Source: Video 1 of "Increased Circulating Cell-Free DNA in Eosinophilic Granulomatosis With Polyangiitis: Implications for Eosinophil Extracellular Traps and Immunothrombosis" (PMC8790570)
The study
The authors measure cell-free DNA in the serum of patients with vasculitis, examine patient tissue, and compare extracellular DNA traps made in vitro by eosinophils and neutrophils isolated from the blood of healthy donors.

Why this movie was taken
It is cited where the in vitro trap assay is described, as a check on the source of the DNA. The cells are most likely purified human eosinophils. In that assay cells were kept at 37°C in 0.3% BSA/RPMI with 10 ng/ml PMA for 180 min; the movie has no caption of its own, so its exact conditions are unsure. It is a single panel, with fluorescence laid over a transmitted-light image. Green is probably SYTOX green, a DNA dye that cannot enter intact cells. Blue is probably a cell-permeable DNA dye such as Hoechst, but is not stated. No clock or scale bar is seen in the first and last frames; about 24 distinct images.

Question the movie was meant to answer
How does DNA staining change over time in stimulated cells, and does any extracellular DNA come from nuclei or mitochondria?

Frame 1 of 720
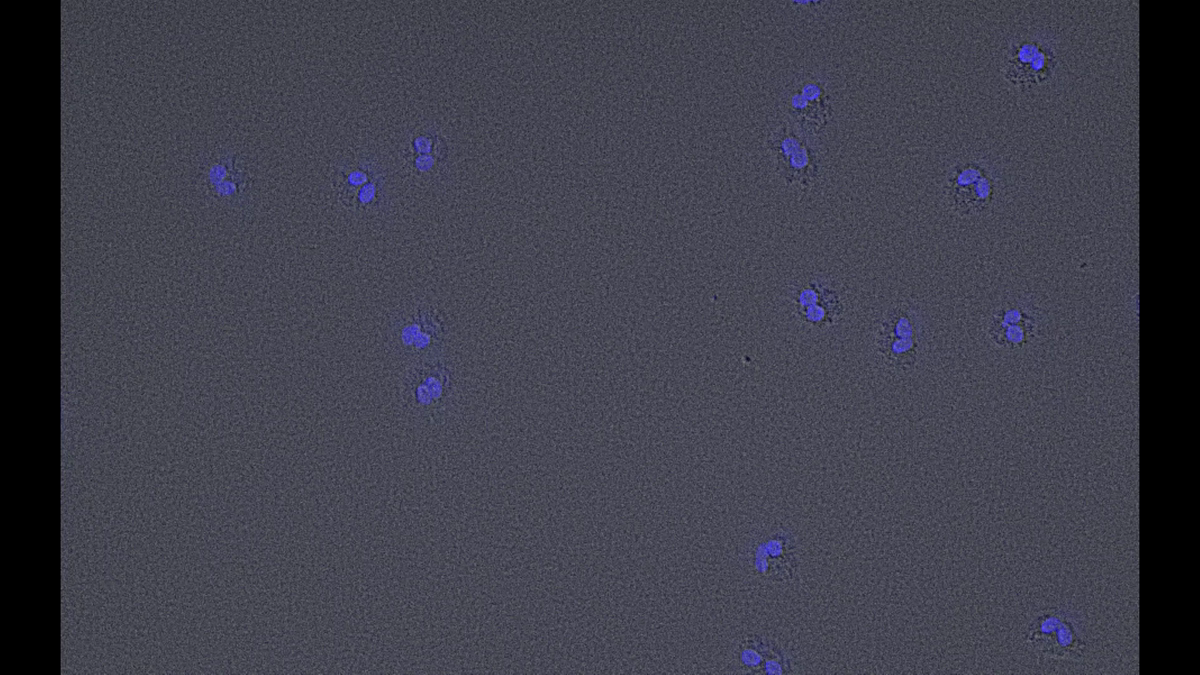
These are most likely human blood eosinophils, short-lived granulocytes that carry a two-lobed nucleus and a cytoplasm packed with granules of cationic, toxic proteins. Nearly every cell here shows two compact, paired lobes in the probable Hoechst channel, beside coarse, granular cytoplasm in transmitted light, which fits that identity better than the three to five lobes typical of neutrophils.

PMA, if used as in the assay, bypasses receptors and activates protein kinase C directly. In other work this drives the NADPH oxidase, and over tens of minutes to hours granulocytes can lose nuclear lobes, decondense chromatin, rupture and spill DNA as traps. Eosinophils have also been reported to expel mitochondrial DNA while staying alive. The two routes predict different sequences: nuclear release should begin with lobes rounding, swelling and taking up SYTOX as membranes fail, whereas mitochondrial release should put SYTOX signal outside cells whose nuclei stay lobed and SYTOX-negative.

At this point the cells look intact and have not begun trap formation. No SYTOX signal is visible, so their membranes are probably still excluding the dye and no extracellular DNA is detectable. The lobes keep sharp outlines and textured chromatin, and the cells sit mostly apart, so each one's fate can be followed.

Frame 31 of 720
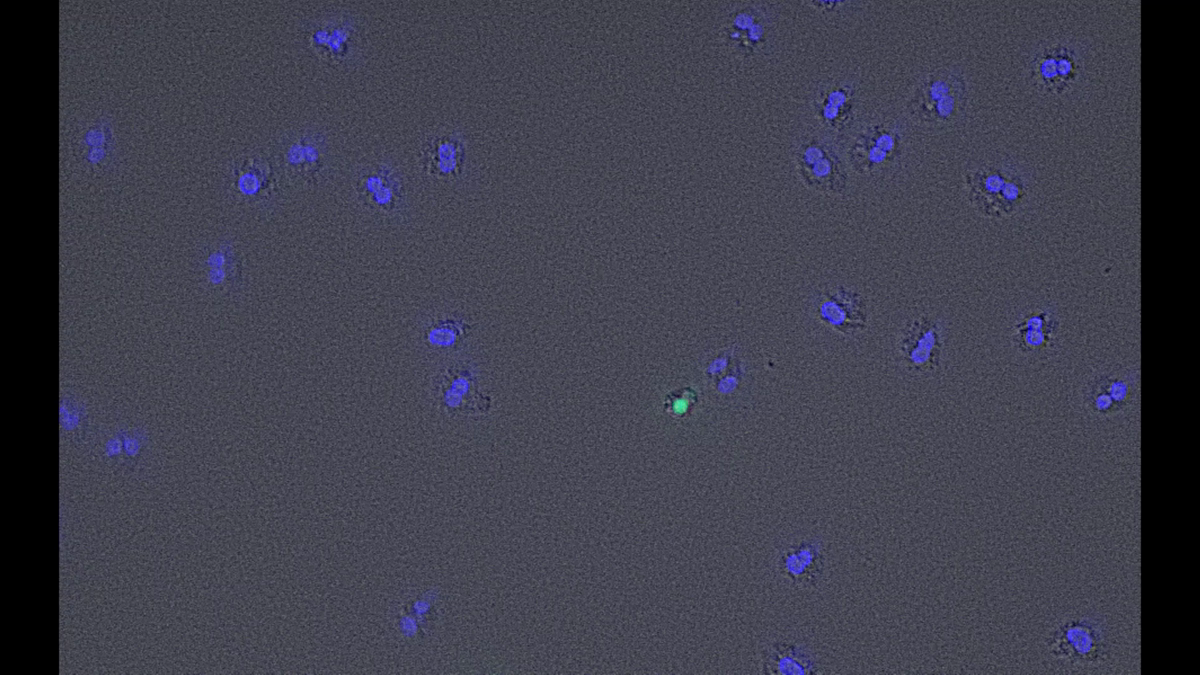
The eosinophils are still settling from suspension, and nearly all of them keep SYTOX out, so trap release has not begun. About ten more cells now lie on the surface, several with dim, soft nuclei as if not fully down.

One newcomer is SYTOX-positive: its membrane has failed, and the dye marks a single small, round, dense nucleus in a shrunken cell. No cell lay there earlier, so it probably arrived already dying, perhaps from spontaneous apoptosis or purification damage. A PMA-driven trap should instead show swollen, spreading chromatin. Its DNA stays confined to the nucleus, with no halo or strands.

Among the cells present from the start, a few nuclei that showed two lobes now look like one oval with a brighter rim. This could be early lobe fusion after stimulation, but a rolling cell that stacks its lobes would look the same. No SYTOX signal lies outside the lobed cells, so nothing yet points to mitochondrial DNA release.

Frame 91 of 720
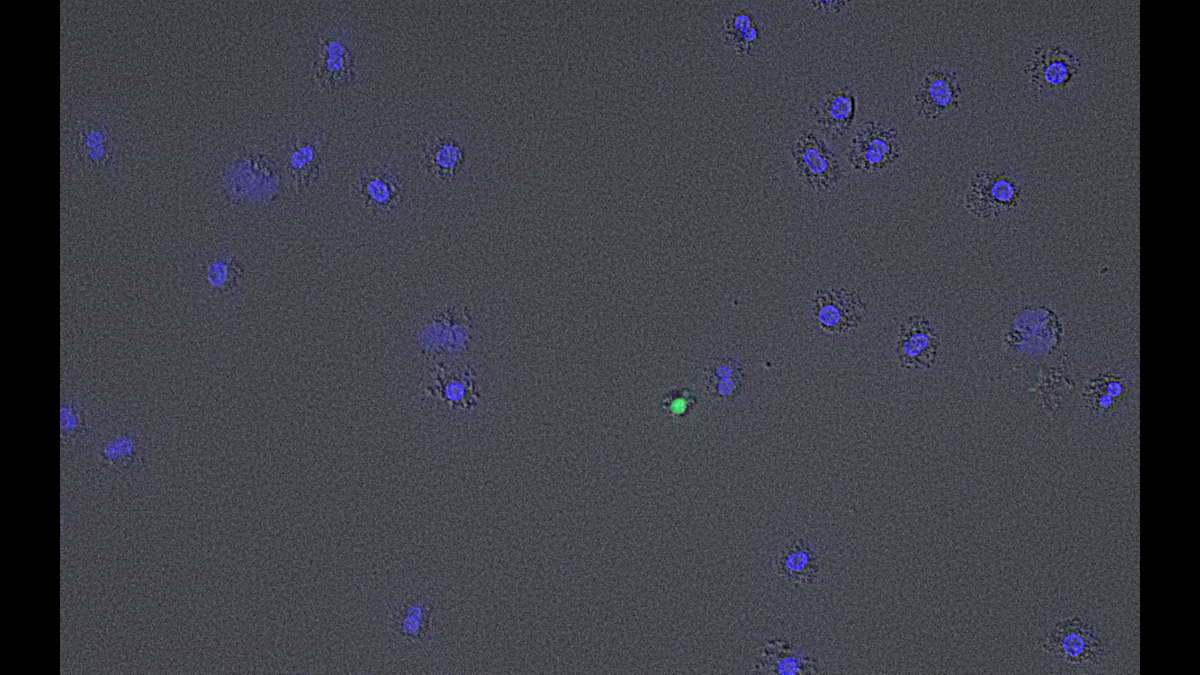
The eosinophils are now responding as a population: most have drawn their two lobes into one compact nucleus, and three have gone on to decondense their chromatin. Because so many cells have changed together, and two of the swollen nuclei come from cells that already looked oval, those ovals were probably an early nuclear response rather than rolling. Delobulation and rounding also precede trap release in eosinophils exposed to a fungus [PMC7930393]. The single nuclei have a bright rim, suggesting chromatin still held at the envelope, while the granular cytoplasm has spread more widely around them.

In the three advanced cells, dim DNA stain now covers three to four times the area of a compact nucleus, as expected if chromatin unfolds. A notch or cleft still separates two lobes, so the DNA has not simply flooded the cytoplasm; whether the envelope is torn cannot be seen. They remain SYTOX-negative, so chromatin appears to expand before the plasma membrane becomes permeable. A few cells stay clearly bilobed, so the response is not synchronous.

Beside one swollen cell lies a granular patch without a nucleus, bearing a faint SYTOX-positive streak. This may be extracellular DNA, but its source, nuclear or mitochondrial, cannot be told. The early dead cell stays condensed, unlike these.

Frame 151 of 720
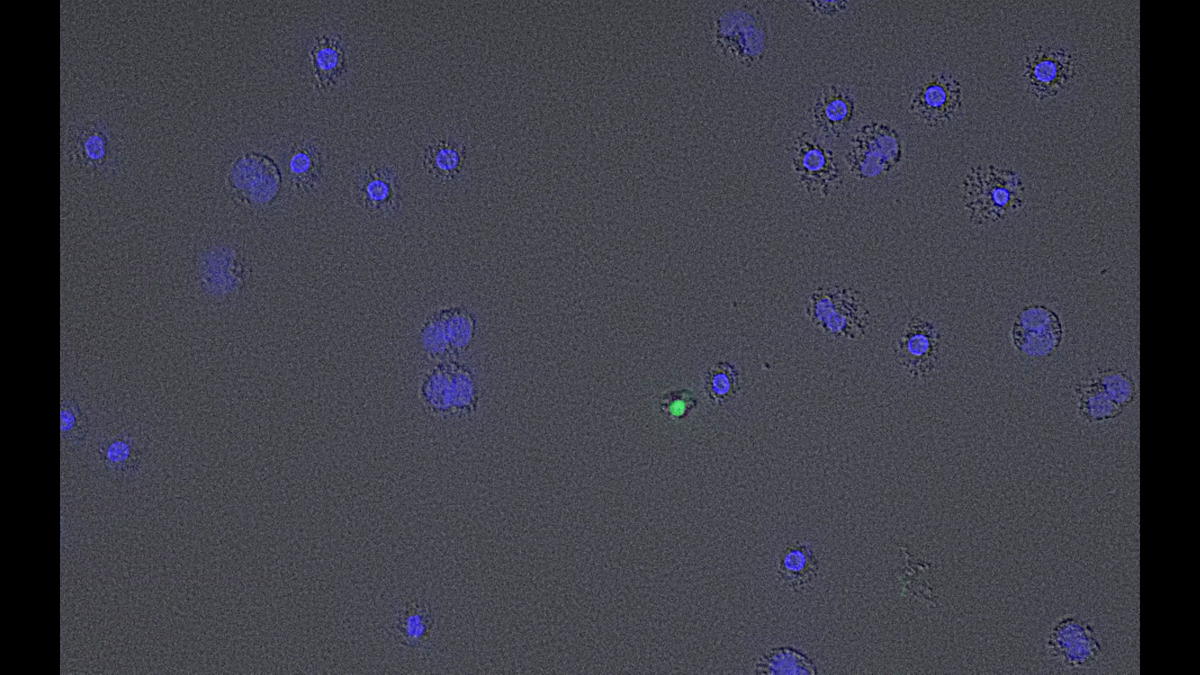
The eosinophils are passing through an abrupt step: about eight more have swollen their chromatin, bringing the total to roughly eleven. These nuclei were still compact midway through the interval, so slow rounding gives way to fast expansion. Loosening of chromatin, perhaps by histone modification, probably lets the same DNA fill a larger, dimmer volume. Cleavage by granule proteases, important in neutrophils, is less likely here because eosinophils carry far fewer proteases [PMC6193060]. Swollen cells also become rounder and smoother; in neutrophils, chromatin swelling itself presses the cell into a sphere [PMC6138659], and loss of cytoskeleton could add to this.

Several expand as two distinct lobes, including one whose nucleus had looked like a single ring. The earlier "fusion" was therefore probably lobes packed together, at least in some cells, and chromatin still seems confined within each lobe. One clearly bilobed cell swelled without visible rounding.

No swollen cell takes up SYTOX, so expansion still precedes membrane permeability. The anucleate granular patch has glided well away from its neighbour with its shape unchanged and the SYTOX-positive streak still attached. It is most likely a loose cell remnant carrying a little DNA in the fluid, rather than a crawling cell or an anchored trap.

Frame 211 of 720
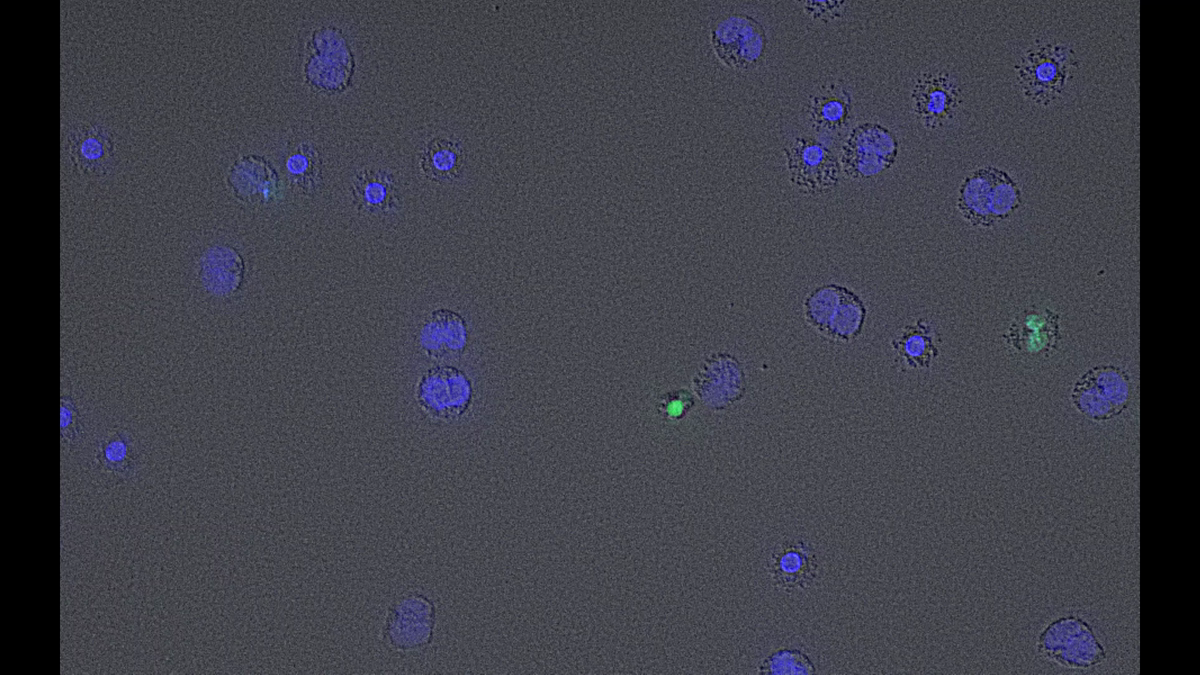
Membrane failure has now begun in the swollen eosinophils, giving the sequence expected for nuclear release: chromatin expands first, then SYTOX enters. In one cell with two large, pale lobes, the smooth outline gives way to a ragged ring of granules and the DNA shrinks, midway through the interval, to an hourglass about a third of its former area. Loss of internal pressure, or cationic granule proteins binding the DNA, could cause that shrinkage. Its stain passes from mixed to mostly SYTOX, probably as SYTOX displaces or quenches Hoechst on the same DNA. The signal keeps the two-lobed form, so it is nuclear, and most of it still lies within the cell remnant.

A second swollen cell shows a spot carrying both dyes at one edge with a faint SYTOX haze beyond it, perhaps DNA leaking through a local breach.

Most of the other swollen nuclei brighten in Hoechst without growing much further, while compact nuclei brighten only slightly. Opened chromatin probably binds more dye, or the failing cell no longer keeps the dye low, so decondensation may continue after the nucleus reaches full size.

Four more compact nuclei have expanded, one ring-like nucleus opening into two clear lobes, again supporting packing over fusion. Several cells remain compact. The anucleate fragment has drifted out of view.

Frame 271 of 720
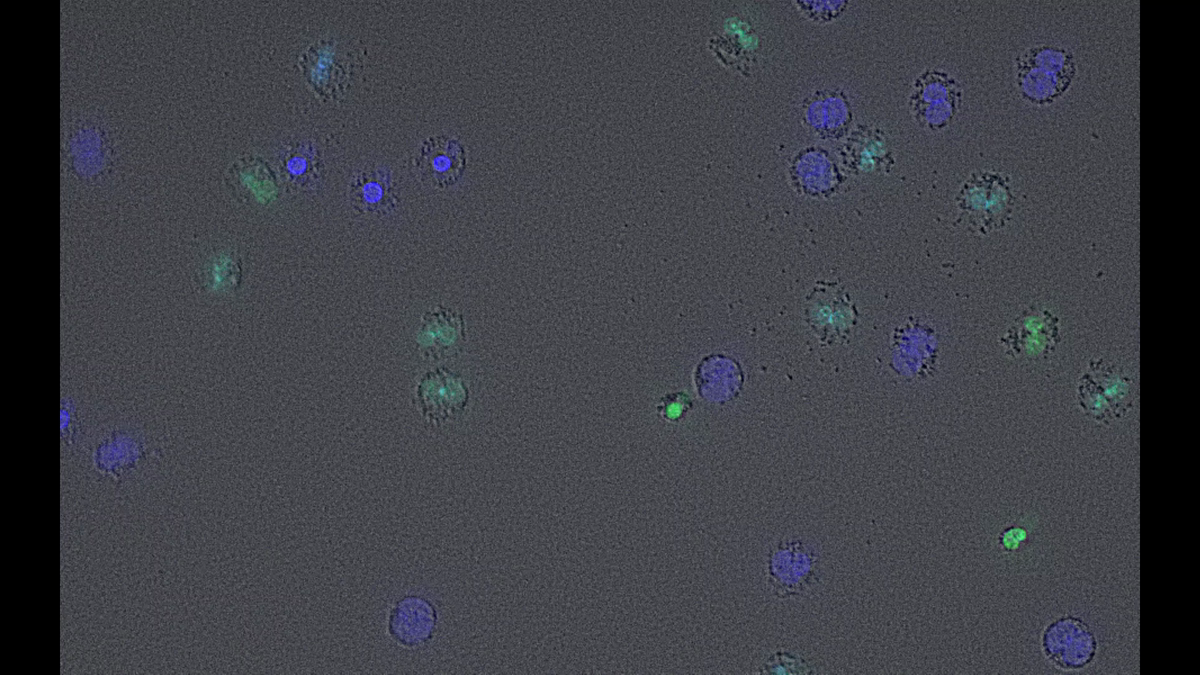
Plasma membrane failure now sweeps through the swollen eosinophils: about ten more admit SYTOX, nearly all in the second half of the interval, so a slow, uneven build-up ends in fast lysis. Their swollen nuclei first go on brightening in Hoechst. Then, at lysis, Hoechst falls, SYTOX appears and the nucleus contracts to a little under half its area, all between one image and the next. Dim twin lobes or brighter central strands remain, which supports a nuclear source. The cell with the edge breach goes first, its SYTOX spreading from one lobe to both.

Most DNA still sits inside or against the ring of granules, so permeability does not yet mean trap release. One lysed cell has its two-lobed DNA to one side of its granules, but its nucleus was already on that side before lysis and shifts only slightly as it contracts. This is an eccentric nucleus rather than clear expulsion. Dark specks now surround several ruptured cells and are probably free granules, which lysing eosinophils release in other work.

About eight more compact nuclei swell without SYTOX, leaving only about four compact. A small, dense SYTOX-positive cell drifts in along the same heading as the earlier anucleate fragment, so fluid flow probably carries both. It was probably already dead and is not a trap.

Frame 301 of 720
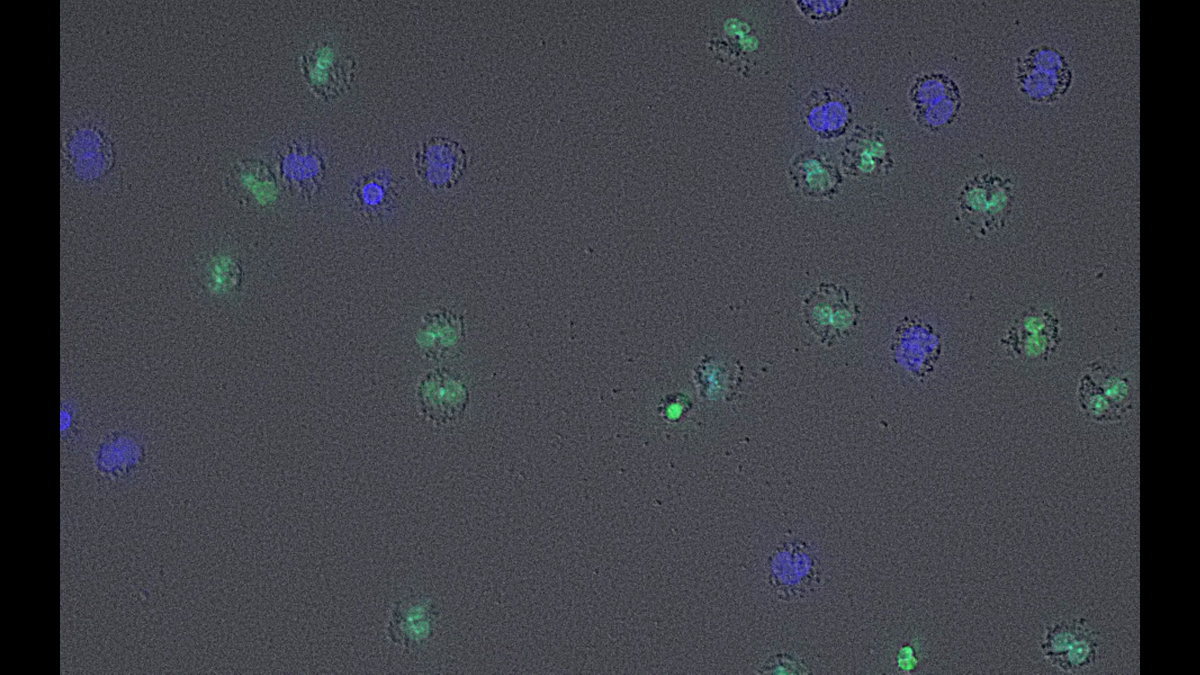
Membrane failure continues, but the eosinophils that lysed earlier show no DNA spreading outward. Four more swollen cells admit SYTOX. Three of them were the roundest, smoothest cells, and each now has a ragged ring of granules around shrunken nuclear DNA, so the smooth, ballooned state probably comes just before rupture. Several swollen cells with rougher outlines stay SYTOX-negative, so swelling alone does not set the time of lysis.

In cells already permeable, the dim twin lobes sharpen into brighter SYTOX-positive bodies joined by a bright bridge. They do not contract further and if anything are slightly larger, so contraction was completed around rupture, while SYTOX keeps loading afterwards. A surviving envelope or lamina may hold the lobes. This strengthens the nuclear source but also means most DNA is exposed to dye rather than cast out as a web. Even the nucleus lying to one side of its granules keeps its two lobes and its place.

Two compact nuclei swell without SYTOX, leaving about two compact. No separate extracellular signal points to mitochondrial release.

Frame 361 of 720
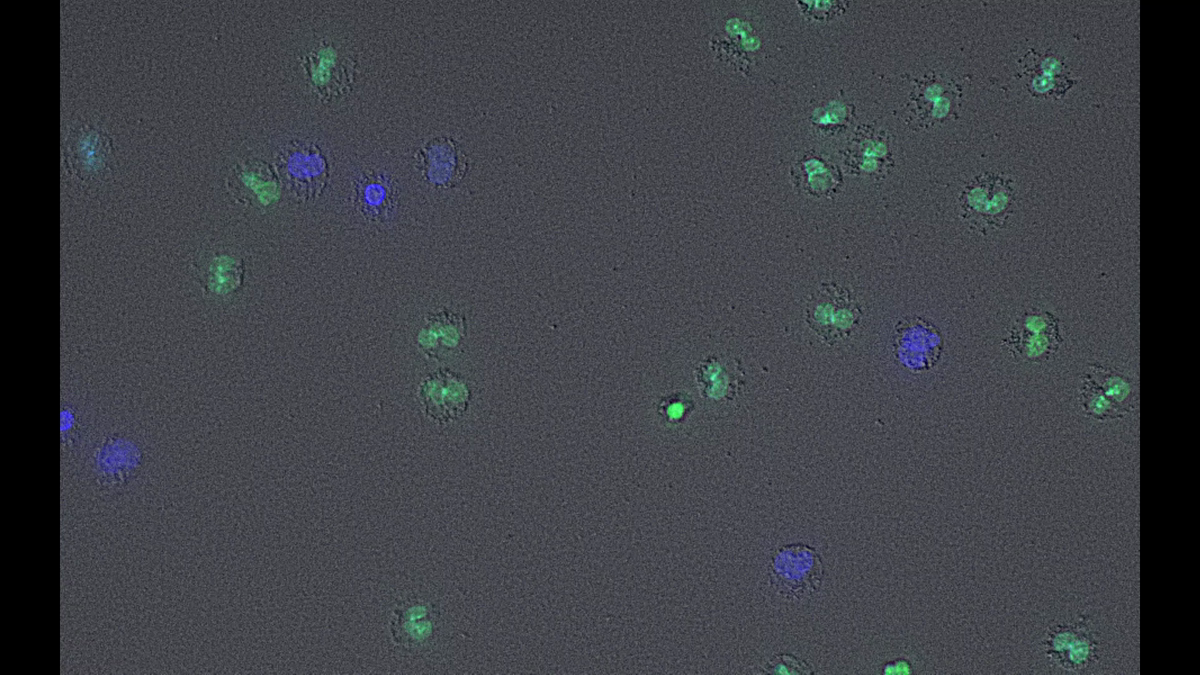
Lysis is claiming the last swollen eosinophils: five more admit SYTOX clearly, leaving about seven that exclude it or hold only a trace, two of them with compact nuclei. One bilobed cell shows the order of events. Its granules scatter and its Hoechst falls by about half while the lobes are still large and carry only a trace of SYTOX; then the lobes shrink, load SYTOX and are joined by a bright bridge. Contraction therefore follows the first loss of integrity, perhaps as lost pressure and cationic granule proteins compact the chromatin. Because Hoechst falls before SYTOX is strong, visible SYTOX displacement cannot be the whole explanation I gave earlier; Hoechst may also be lost from the DNA at rupture.

A second swollen cell repeats the start of this sequence more slowly: its Hoechst pales while the nucleus stays large, and a faint SYTOX signal is just appearing. Its membrane may already be leaking.

In cells permeable earlier, the lobes grow brighter and sharper but stay beside their granules. The exposed DNA is clearly nuclear, yet no web spreads and no separate signal suggests mitochondrial release.

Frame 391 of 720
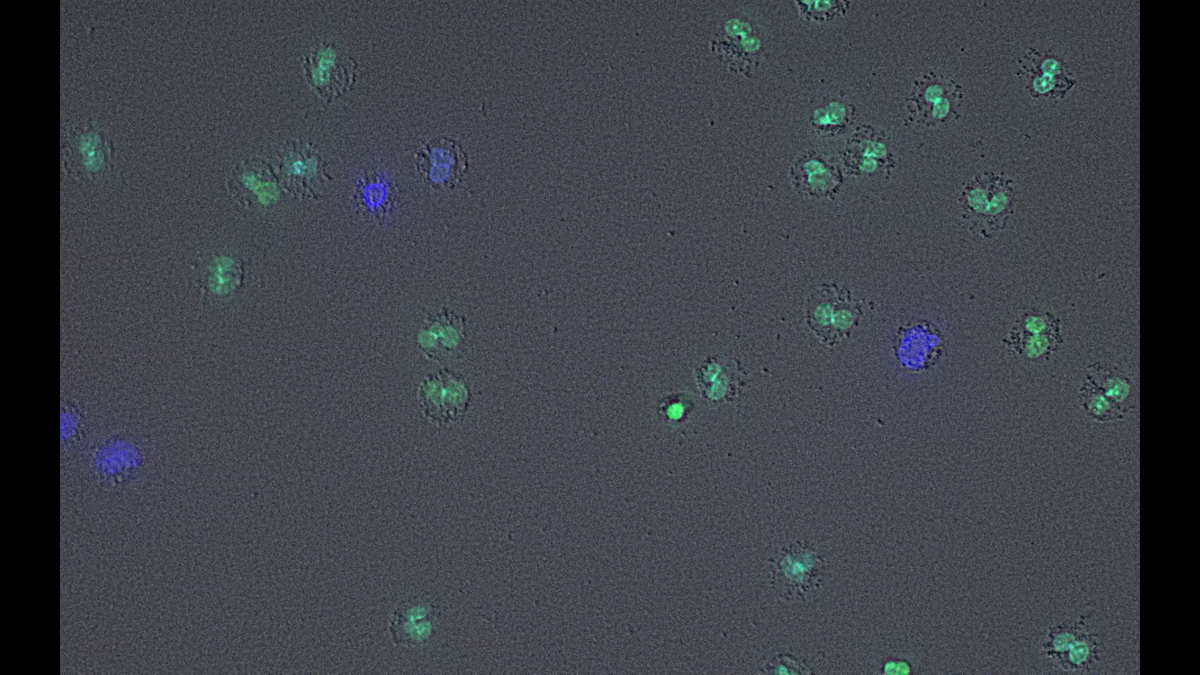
Lysis continues at a slower pace as the pool of intact eosinophils runs out: two more swollen cells admit SYTOX abruptly, leaving about four that exclude it and one that is leaking slowly. In the two abrupt cases, large Hoechst-stained lobes give way to dim ones around a bright centre carrying both dyes, while the granules loosen into a ragged ring. The chromatin where the lobes meet is probably densest, so it shows dye first. A cell at this mixed stage in the last frame has become mostly SYTOX-positive, with clearer twin lobes, so the mixed stage is a brief step after rupture.

The pale cell has now begun to take up SYTOX: the signal over its nucleus is weak but definite, and its lobes have shrunk by about a fifth with a brighter line between them. Its granules keep their ring, so paling did herald permeability, though by a gradual leak rather than a burst. One of the last two compact nuclei has swollen; the other keeps its ring shape, slightly distorted.

Cells already permeable barely change: their DNA stays two-lobed beside the granules. This supports a nuclear source, but still shows neither a spreading web nor separate mitochondrial DNA.

